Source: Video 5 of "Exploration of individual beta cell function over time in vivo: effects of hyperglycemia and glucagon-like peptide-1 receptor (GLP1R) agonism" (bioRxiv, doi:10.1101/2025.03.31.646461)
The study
The authors graft mouse pancreatic islets into the anterior chamber of the eye of living mice and image calcium in individual beta cells through the eye over several days, comparing control hosts with hosts under metabolic stress and testing a GLP1R agonist.

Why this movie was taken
It is the first session (day 0, label "Day-0 CTR") of the control series, 21 weeks after grafting, in an anaesthetised wild-type C57BL/6J host on regular chow. Donor islets (Ins1Cre:GCaMP6f) carry the calcium sensor GCaMP6f in beta cells only (green, brighter when calcium rises). Magenta is taken to be PA-mCherry, delivered by adenovirus before grafting; it became fluorescent in a random subset of cells and serves as landmarks for finding the same plane again. One panel, a single confocal plane. The stated acquisition rate is 3 frames per second, but poor or blurred frames could be removed, so follow the printed clock (0 to about 698 s). Scale bar 25 µm.

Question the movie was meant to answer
Does calcium in the beta cells change over the recording, and if so where, when and in which cells?

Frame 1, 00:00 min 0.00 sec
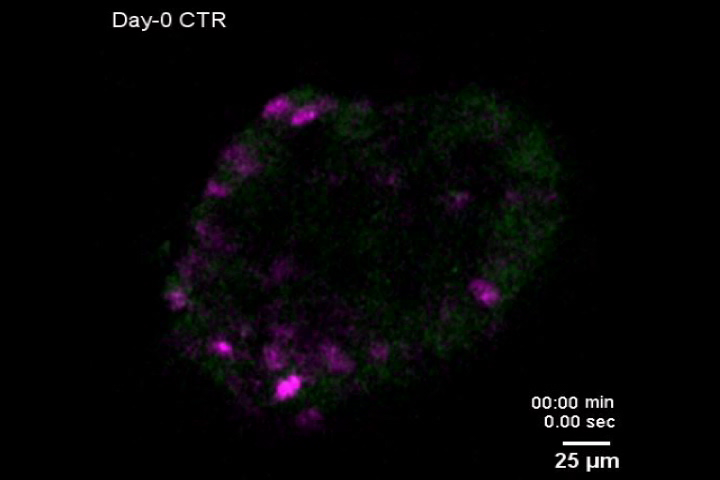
The beta cells of this grafted islet appear to be at low cytosolic calcium as the recording opens: GCaMP6f is faint everywhere, and no cell or group of cells stands out above the rest. The islet, about 200 µm across in this plane, has had 21 weeks in the eye, time enough in similar grafts for host vessels and nerves to grow in, so its beta cells should be sensing the mouse's own blood glucose. Glucose metabolism raises ATP, which closes KATP channels; the membrane depolarises, voltage-gated calcium channels open, and the calcium that enters triggers insulin release. Gap junctions of connexin 36 couple neighbouring beta cells, so in other islet work calcium often rises in pulses or waves shared by many cells. The recording asks whether that happens here without added stimulus, and which cells take part.

GCaMP6f is slightly stronger along the islet's outer rim than in its core, which probably reflects light lost in deep tissue more than quieter central cells. PA-mCherry marks scattered cells, mostly near the periphery, where adenovirus reaches most easily; it reports identity, not activity. One frame cannot separate a silent islet from one between pulses.

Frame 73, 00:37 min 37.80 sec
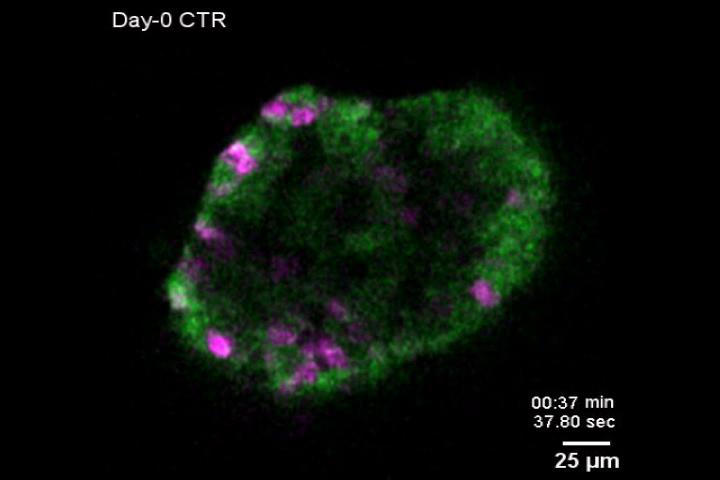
The beta cells fire two shared calcium pulses in this interval, so the opening frame caught a pause rather than a silent islet. The first starts on the far rim, opposite the main PA-mCherry cells: GCaMP6f is up there alone at 3.15 s, reaches the upper left by about 5 s and most of the islet by 6 s. It falls on the left by about 14 s, lingers on the far rim, and is low by 19 s. After about 12 s of quiet, calcium rises first in a small group beside the upper-left PA-mCherry cells at 31.5 s, reaches the far rim by 34.65 s, and by 37.8 s most of the rim and, more weakly, the core have joined.

The two pulses therefore start at opposite sides. That order suggests a wave from a local group, probably carried by depolarisation through connexin 36 junctions as calcium channels open in successive cells. In isolated mouse islets too, waves start at the periphery and their origin can move from one wave to the next (PMC11820133). Calcium-activated and KATP potassium currents probably end each pulse. The focal plane swings back and forth every few seconds, but a closely matching plane was dim at 19 s and bright at 37.8 s, so movement alone cannot explain the pulses.

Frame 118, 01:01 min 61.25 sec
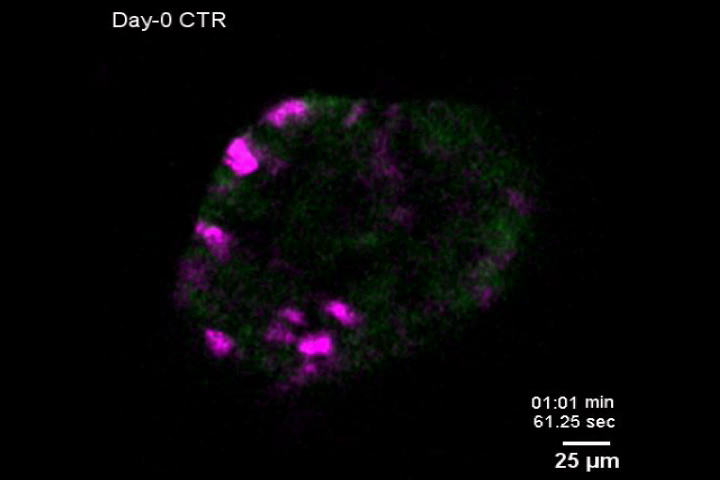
The second pulse ends and the beta cells return to rest, with calcium falling in roughly the order in which it rose. At 42.4 s GCaMP6f is already weaker around the upper-left PA-mCherry cells, where the pulse began. By 45.5 s the left and lower rim have gone dim while the opposite rim is still high, and by 48.7 s that side has mostly fallen too. The first pulse also lingered there, although it began there, so the far rim may regularly be the last to finish: partly because this wave reached it late, and partly because its cells stay active longer. Once the membrane repolarises and calcium channels close, pumps probably return calcium to the ER and export it.

The islet then stays quiet to 61.3 s, apart from a faint patch on the far rim that could be residual calcium or simply more sensor. Closely matching planes at 45.5 and 58.1 s differ clearly on that rim, so drift does not explain the fall.

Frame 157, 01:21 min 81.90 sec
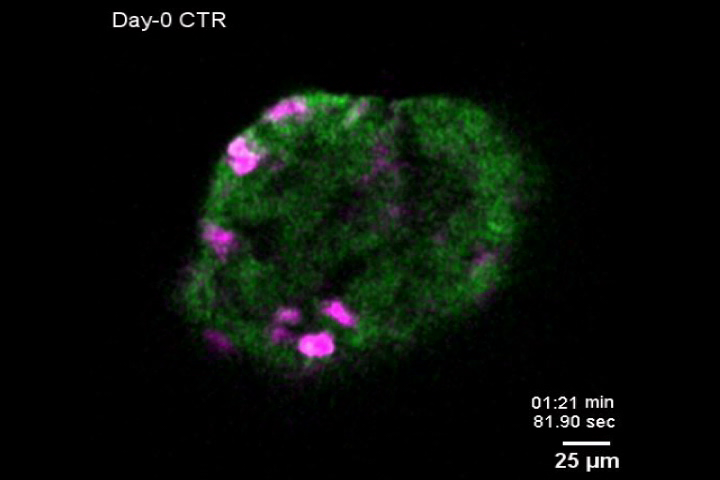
After about 30 s of rest the beta cells fire a third shared calcium pulse, and it starts on the far rim. GCaMP6f is still low at 75.6 s, rises along the far rim alone at 77 s, and by 78.75 s is high there and up around the upper-left PA-mCherry cells. The lower-left rim and much of the core join by 81.9 s. The plane at 81.9 s closely matches the dim one at 61.25 s, so the rise is real.

The wave thus returned to the first pulse's starting side and did not repeat the second pulse's route. That weakens the idea of one fixed leader group and suggests at least two groups excitable enough to start a wave. A faint glow beside an upper-left PA-mCherry cell at 67.55 s, gone by 69.3 s, barely exceeds the resting variation; it could be a local start that failed to recruit coupled neighbours, or just movement.

Onsets near 3, 31 and 77 s are about 28 and 45 s apart, so the rhythm is irregular, probably because the return of excitability varies as potassium currents fade.

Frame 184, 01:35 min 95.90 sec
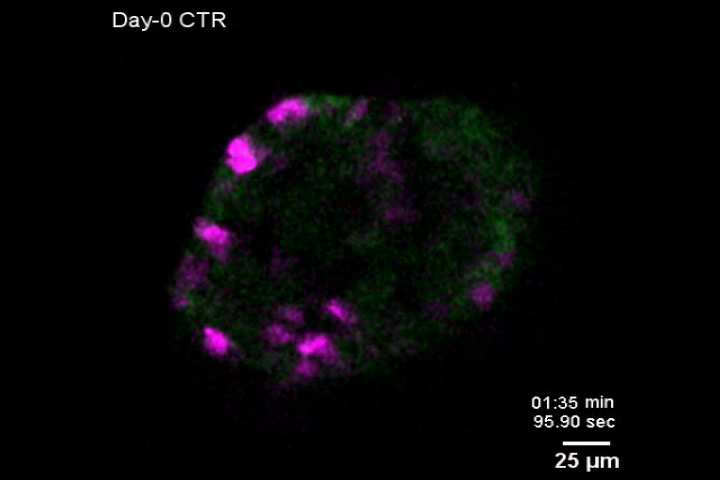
The third pulse spreads through the core, peaks, and then ends across the beta cells within a few seconds. At 86.45 s GCaMP6f is high through much of the core and lower islet as well as the rim, so central cells are clearly excitable, which supports reading their usual dimness as optical. By 89.6 s calcium has dropped in the core and left interior while the far rim stays high. By 91.35 s the far rim has largely fallen too, and the islet is still quiet at 95.9 s. Closely matching planes (81.9 with 89.6 s, 83.3 with 91.35 s) make both steps real.

The far rim rose first here and still fell last, as in the first pulse, so late arrival of a wave cannot explain why it finishes late. Its cells probably hold their depolarisation longer, perhaps through higher glucose metabolism or weaker potassium currents, although brighter sensor there could exaggerate the delay. The abrupt final drop suggests coupled cells repolarising nearly together, with calcium clearance following.

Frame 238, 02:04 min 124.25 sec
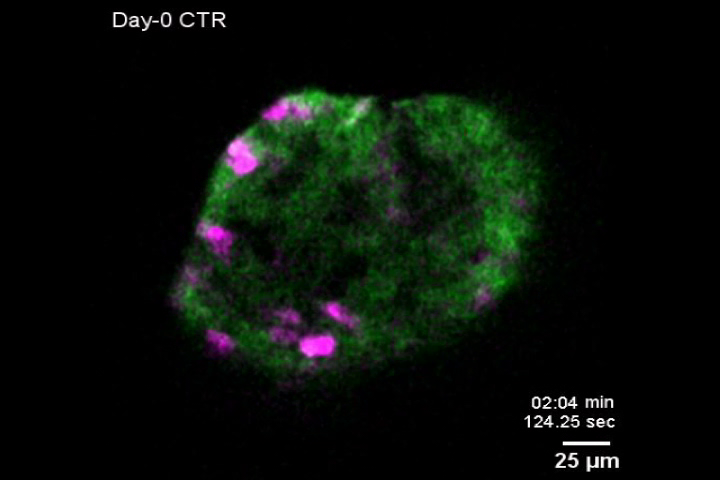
The beta cells rest for about 20 s and then fire a fourth shared calcium pulse, again starting on the far rim. GCaMP6f stays low through 113.4 s. At 114.8 s calcium is up along that rim while the upper-left, lower-left and core cells are still dim. By 116.55 s it is high around the upper-left PA-mCherry cells and rising in the core, by 117.95 s it has reached the left rim, and by 124.25 s the whole islet is active. Matching planes (110.25 with 114.8 s, 105.35 with 124.25 s) make the rise real.

If this is one wave, it crossed roughly 175 µm in less than about 4.5 s, some 40 µm/s or more, which fits depolarisation passing through gap junctions. The core rises with the left side and not after it, so it is probably on the wave's route.

The far rim has now started three of four pulses; only the second began elsewhere. Cells that rise early and fall late are probably more excitable, perhaps through higher glucose metabolism: activating glucokinase strengthens leading cells in isolated islets (PMC11820133). They do not lead every time, however. This onset comes some 38 s after the last, so the rhythm remains irregular.

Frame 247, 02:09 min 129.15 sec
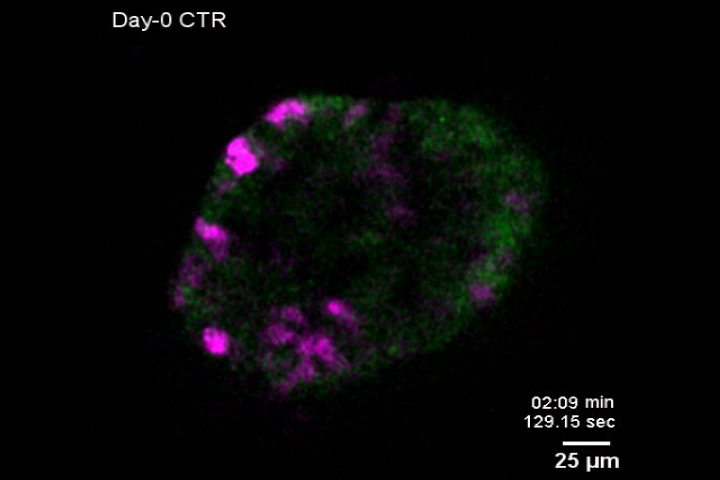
The fourth pulse ends, and the far-rim beta cells, which started it, are again the last to come down. By 126 s GCaMP6f is low through the core and most of the left side, while the far rim and the adjoining lower rim stay high. Calcium there eases at 127.4 s and is mostly gone by 129.15 s. The planes from 126 to 129.15 s match closely, so the far-rim fall is real; the plane shifted between 124.25 and 126 s, so the core's drop may look sharper than it was.

Far-rim cells were therefore active for roughly 12 to 13 s, against about 9 to 10 s on the left rim. The gap is only a few seconds, but it comes from both an earlier start and a later finish. This supports cell-specific durations, probably because far-rim cells keep calcium channels open longer before potassium currents repolarise them, though brighter sensor may still exaggerate the difference. Once the rest of the islet has repolarised, its cells probably draw current from the far rim through connexin 36 junctions, helping to end the pulse there too.

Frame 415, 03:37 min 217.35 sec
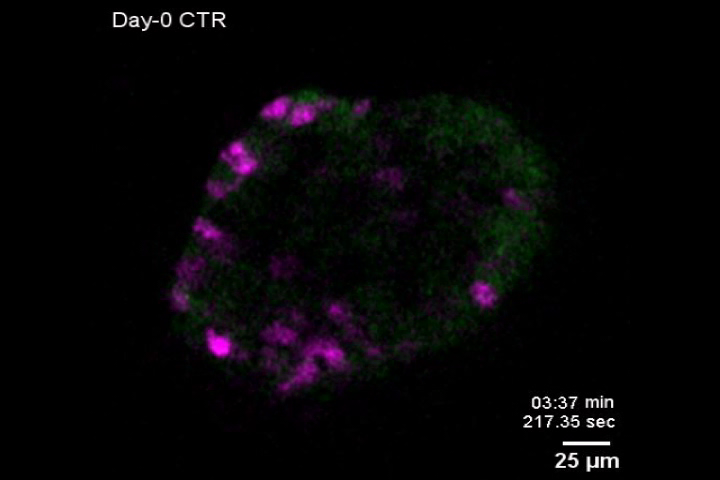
The beta cells keep cycling between rest and shared calcium pulses: exactly two occur here, with onsets near 165 and 197 s, and calcium is low before, between and after them. In the first, GCaMP6f is low at 163.8 s and up at both the far rim and the upper left at 165.2 s. The left rim and lower left join at about 168 s and drop out by 173.25 to 175 s, when the far rim is still high; it falls by about 177 s.

The second pulse begins at the upper left. Calcium rises faintly beside the PA-mCherry cells there at 197.05 s, is strong there at 198.45 s while the far rim only begins to rise, and reaches the left rim and lower left by about 202 to 205 s. It fades on the left near 208 s and on the far rim by about 211 s. Matching resting planes exist for each step, so these orders are real.

Two sites therefore share the role of starting waves, and the far rim finishes last whichever site starts. That separates early firing from long firing: far-rim cells probably repolarise slowly in every pulse. Intervals of about 50 and 32 s keep the rhythm irregular. In other islet work, such pulses drive pulsatile insulin release, which is not measured here.

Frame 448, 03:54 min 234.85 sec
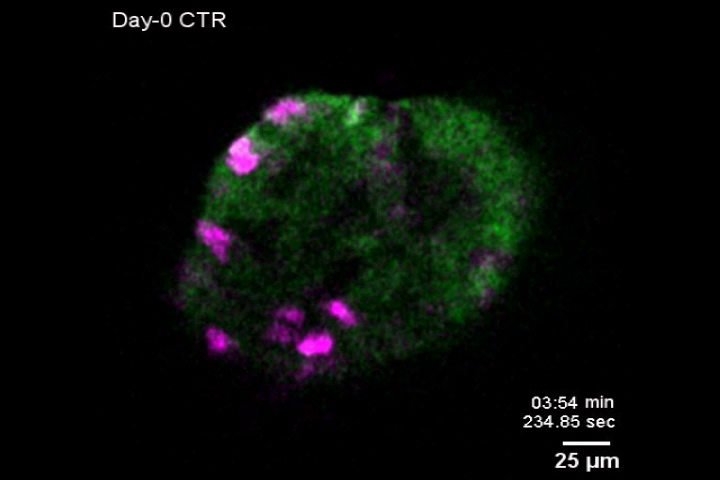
The beta cells start another shared calcium pulse, and the far rim leads again. GCaMP6f is low from 217.35 to 230 s. At 231.7 s calcium is up along the far rim only; by 233.1 s it has reached the upper-left cells, and by 234.85 s much of the core, while the lower left and lower rim lag. The PA-mCherry landmarks match closely between 228.55, 231.7 and 234.85 s, so the rise is real.

If this is one wave, it crossed the roughly 95 µm from the far rim's near edge to the upper left in at most about 3 s, or some 30 µm/s or more, again consistent with gap-junctional spread. The far rim has now clearly started four pulses and the upper left two, with one shared, so far-rim cells are probably frequent, though not fixed, pacemakers.

GCaMP6f rises strongly within several upper-left PA-mCherry cells, more than in the tissue around them, so some landmark cells are probably beta cells that join normally, though signal from neighbours could blur in. The strongest lower PA-mCherry cells show only a small rise here, like the lower-left tissue around them, which has not yet joined; in the third and fourth pulses they rose with their neighbours.

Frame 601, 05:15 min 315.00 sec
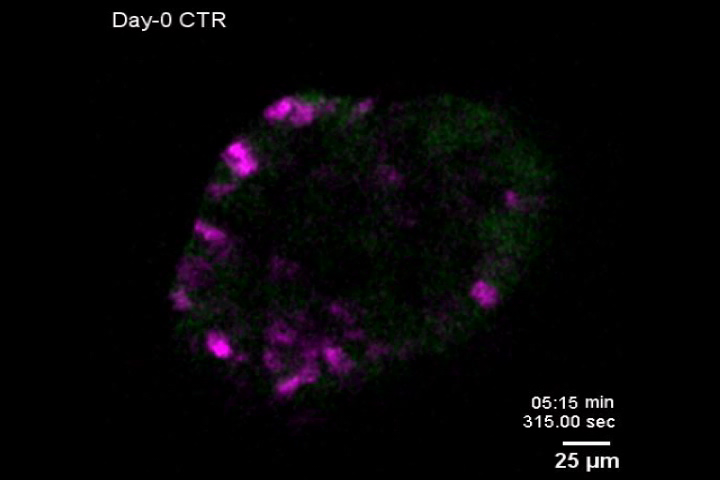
The beta cells finish the pulse under way at 234.85 s, rest, fire another shared pulse and rest again. Calcium spreads to the lower and left rim by about 240 s, leaves the core and left side by about 246 s, stays on the far rim to about 250 s and is low everywhere by 261.45 s. The next pulse starts at 270.9 s on the far rim, with a weaker rise at an upper-left PA-mCherry cell, and by 274 to 276 s GCaMP6f is high across the islet, including the lower rim and lower left. It has left most of the left side by 285 s, retreats to the far rim, and is low from about 293 s to 315 s.

Far-rim cells thus finish last in both pulses. Their plateaus lasted about 18 and 16 s, against roughly 11 s in the earlier pulses, while the left rim dropped out well before. Repolarisation there is therefore slowing from pulse to pulse, perhaps because metabolic drive is rising or potassium currents build more slowly. The PA-mCherry landmarks match closely at 234.85 and 247.45 s, making that retreat real; by 315 s the plane has shifted, so the extra dimness may be partly optical.

The two onsets are about 39 s apart, within the range of earlier intervals. GCaMP6f overlaps a few PA-mCherry cells at the lower left at 275.8 s, so recruitable landmark cells are not limited to the upper left.

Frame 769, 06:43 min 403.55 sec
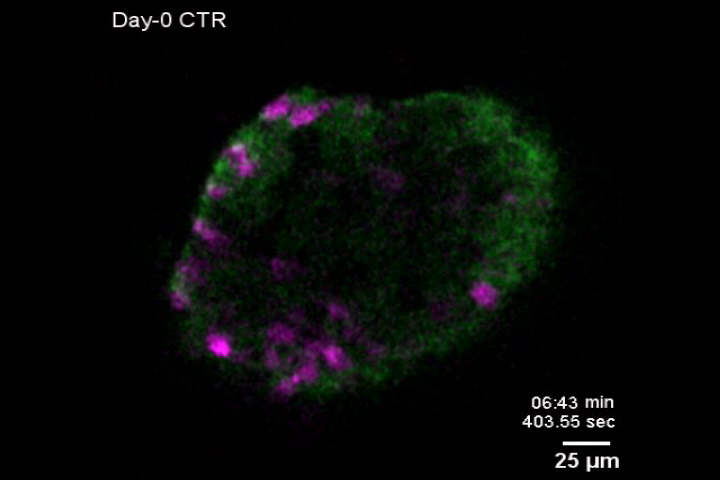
The beta cells rest for unusually long before firing another shared calcium pulse, which starts on the far rim. GCaMP6f is low throughout from 315 to about 397 s, so the pause since the last pulse lasted a little over 100 s. Calcium then rises faintly along the far rim at 398.65 s and clearly at 400.4 s, appears at the upper left by 401.8 s, and by 403.55 s is high at both and, more weakly, along the lower rim and lower left. The core is still weak. Closely matching planes before and after the rise make it real.

The regular pulsing of the first minutes thus stopped for the length of two or three cycles. During the pause the resting signal itself sinks slowly, by about a third, which suggests that residual calcium is still being cleared from cytosol and ER. A long rest could come from a dip in host glucose or a slow metabolic cycle that lowers ATP and lets KATP channels reopen; this movie measures neither. That the far rim fires first after it fits cells that need less drive to reach threshold.

GCaMP6f again overlaps PA-mCherry in some upper-left and left rim cells. The strongest lower-left landmark barely rises, but nor yet does most of the tissue around it.

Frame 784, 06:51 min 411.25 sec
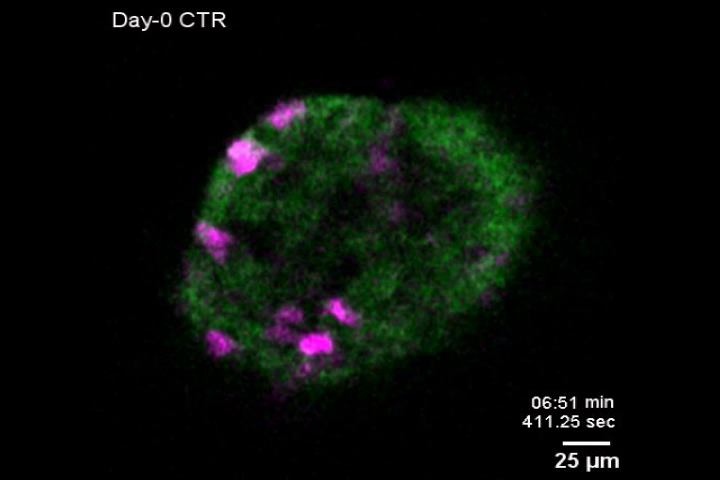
The shared pulse is still recruiting beta cells at 411.25 s, and the lower-left interior joins last. At 403.55 s calcium was high mainly along the far rim and upper left. By 408.1 s GCaMP6f has risen in much of the core, and by 411.25 s it fills the lower left and lower core, while the far rim stays high. The plane moves towards a more strongly labelled depth after 403.55 s, exaggerating the overall gain, but the views at 408.1 and 411.25 s match closely, so this late lower-left recruitment is real.

The lower left also lagged at 119.7 and 234.85 s, so its cells are probably less excitable or more weakly coupled, needing sustained current from active neighbours through connexin 36 junctions to open their calcium channels. The far rim began to rise at about 398.65 s, so its cells have now been active for roughly 12 s, probably holding their plateau while followers join. The strongest lower PA-mCherry cells rise together with this region, so they are probably late-recruited beta cells too. Persistently dark gaps in the core could be vessels, non-beta cells or unrecruited beta cells.

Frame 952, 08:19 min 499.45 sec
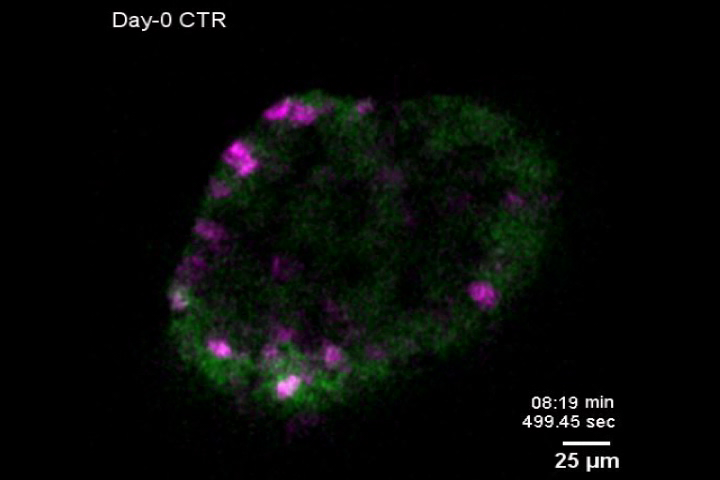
The beta cells enter one long, islet-wide plateau. The previous pulse fades in the core and lower left by 425.6 s and at the upper left by 428.75 s, but the far rim never returns to rest. From there a new wave spreads to the upper left and upper core at 431.9 s and across the islet by about 435 s. GCaMP6f then stays high everywhere until about 488 s, with no return to rest: over 50 s of continuous activity, and about 90 s on the far rim.

Coming after the long quiet spell, this suggests slow modulation of excitability, probably metabolic cycling or rising host glucose that closes more KATP channels; in isolated islets, activating glucokinase can likewise hold calcium in a plateau (PMC11820133). The core and lower left, often late or weak before, are now fully engaged.

The plateau ends in a new order. The far rim dims first, at about 488 to 490 s, while the upper left and core are still high; these fall by 493 s. The lower rim finishes last, with one PA-mCherry cell there strongly active at 499.45 s; similar planes at 493 to 499 s show this was not just a plane shift. The far rim's usual late finish is therefore not fixed. Core gaps stayed dark throughout, favouring vessels or non-beta cells.

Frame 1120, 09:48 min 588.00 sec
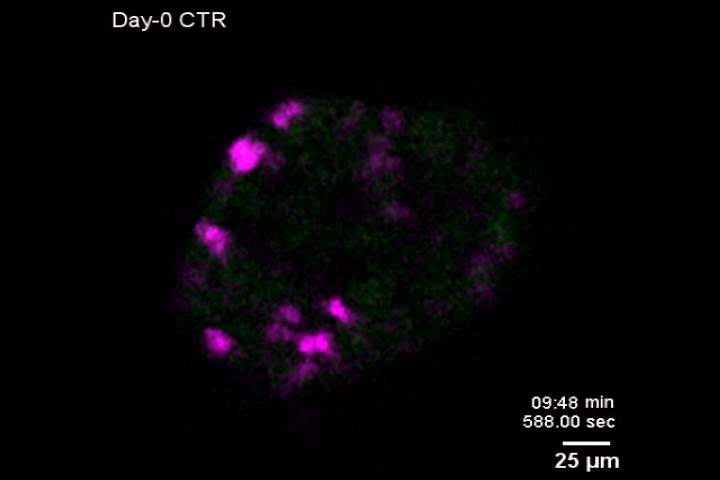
The beta cells drop into a second long rest after their active phase, with no pulse from about 493 s to 588 s. The lower-rim GCaMP6f of 499.45 s fades over the next 10 to 15 s, including in the PA-mCherry cell that stood out there. PA-mCherry landmarks show the tissue swinging between two depths, and calcium is low at both, so movement is not hiding a pulse.

Matching planes (513.8 with 588 s, 529.55 with 573.65 s) show the resting signal itself fading slowly, the far rim included. This is much slower than the end of a pulse, so residual calcium is probably being cleared from cytosol and ER. Sensor bleaching is a weak explanation, because the signal sinks to about the same level as at the end of the first long rest and not below it.

Rest, strong activity and rest again, each lasting over a minute, support slow modulation above the short pulses. In other islet work, metabolic oscillations do this by lowering ATP and reopening KATP channels; falling host glucose could do the same.

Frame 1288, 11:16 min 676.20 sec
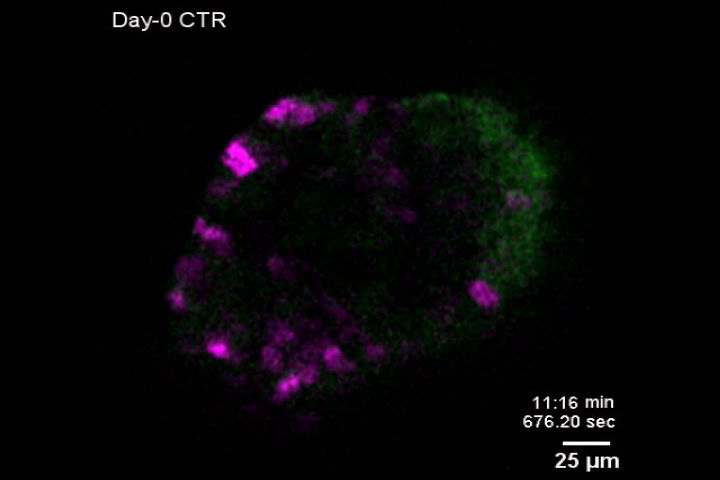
The far-rim beta cells come out of the long rest, first in a failed pulse and then in a second rise, while the rest of the islet stays quiet. Calcium is low through about 643 s, extending the rest to about 150 s. GCaMP6f then rises along the upper and middle far rim at 646.1 s, stays up for some 6 to 8 s without reaching the upper left, core or lower islet, and is back at rest by 655 s. After about 16 s of quiet, the same rim rises again from 673 s and is stronger at 676.2 s. Matching planes make both rises and the rest between them real.

Far-rim cells probably need less glucose-derived ATP to close enough KATP channels and fire, so they recover first as the slow drive returns. In the first event their current through connexin 36 junctions evidently did not bring neighbours to threshold; other islets grafted in the eye also show such local or partial calcium events beside full waves (PMC8397709). A weaker rise in the leading cells, seen here, and poorly excitable followers could both explain the failure. The stronger second response shows that GCaMP6f still works well there, so bleaching cannot explain the quiet spell.

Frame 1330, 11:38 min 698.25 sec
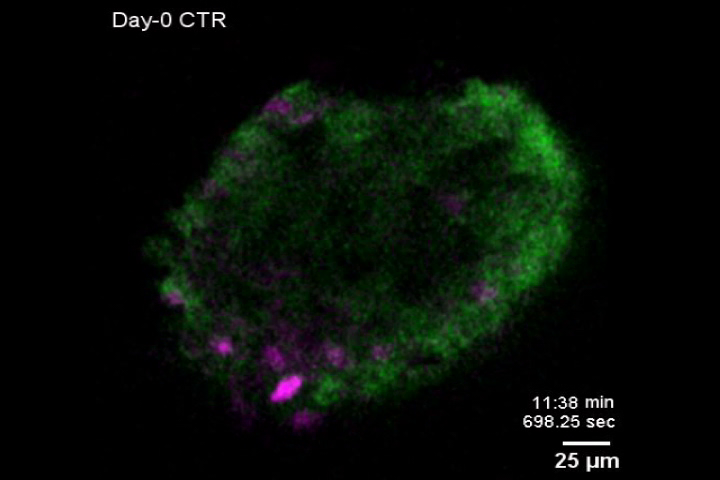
The far-rim beta cells now bring the rest of the islet into a shared calcium pulse, ending the long rest as the recording closes. Calcium stays largely confined to the far rim from 676.2 to 687.05 s, growing stronger there. By 688.8 to 690.2 s GCaMP6f is rising in the core and at the upper left, by 695.1 s along the lower rim, and by 698.25 s along the left rim, with the lower-left interior still weak. PA-mCherry landmarks match well between 687.05 and 698.25 s, so this spread is real.

The far-rim activity at 676.2 s was therefore the lead-in to this pulse, unlike the far-rim event near 646 s, which died out. Its lead of about 16 s is much longer than the 2 to 3 s of earlier far-rim starts, suggesting that followers needed prolonged current through connexin 36 junctions, or rising metabolic drive, to reach threshold.

Across the recording, calcium clearly changes: beta cells fire irregular shared pulses separated by rests, with the far rim a frequent but not exclusive leader.

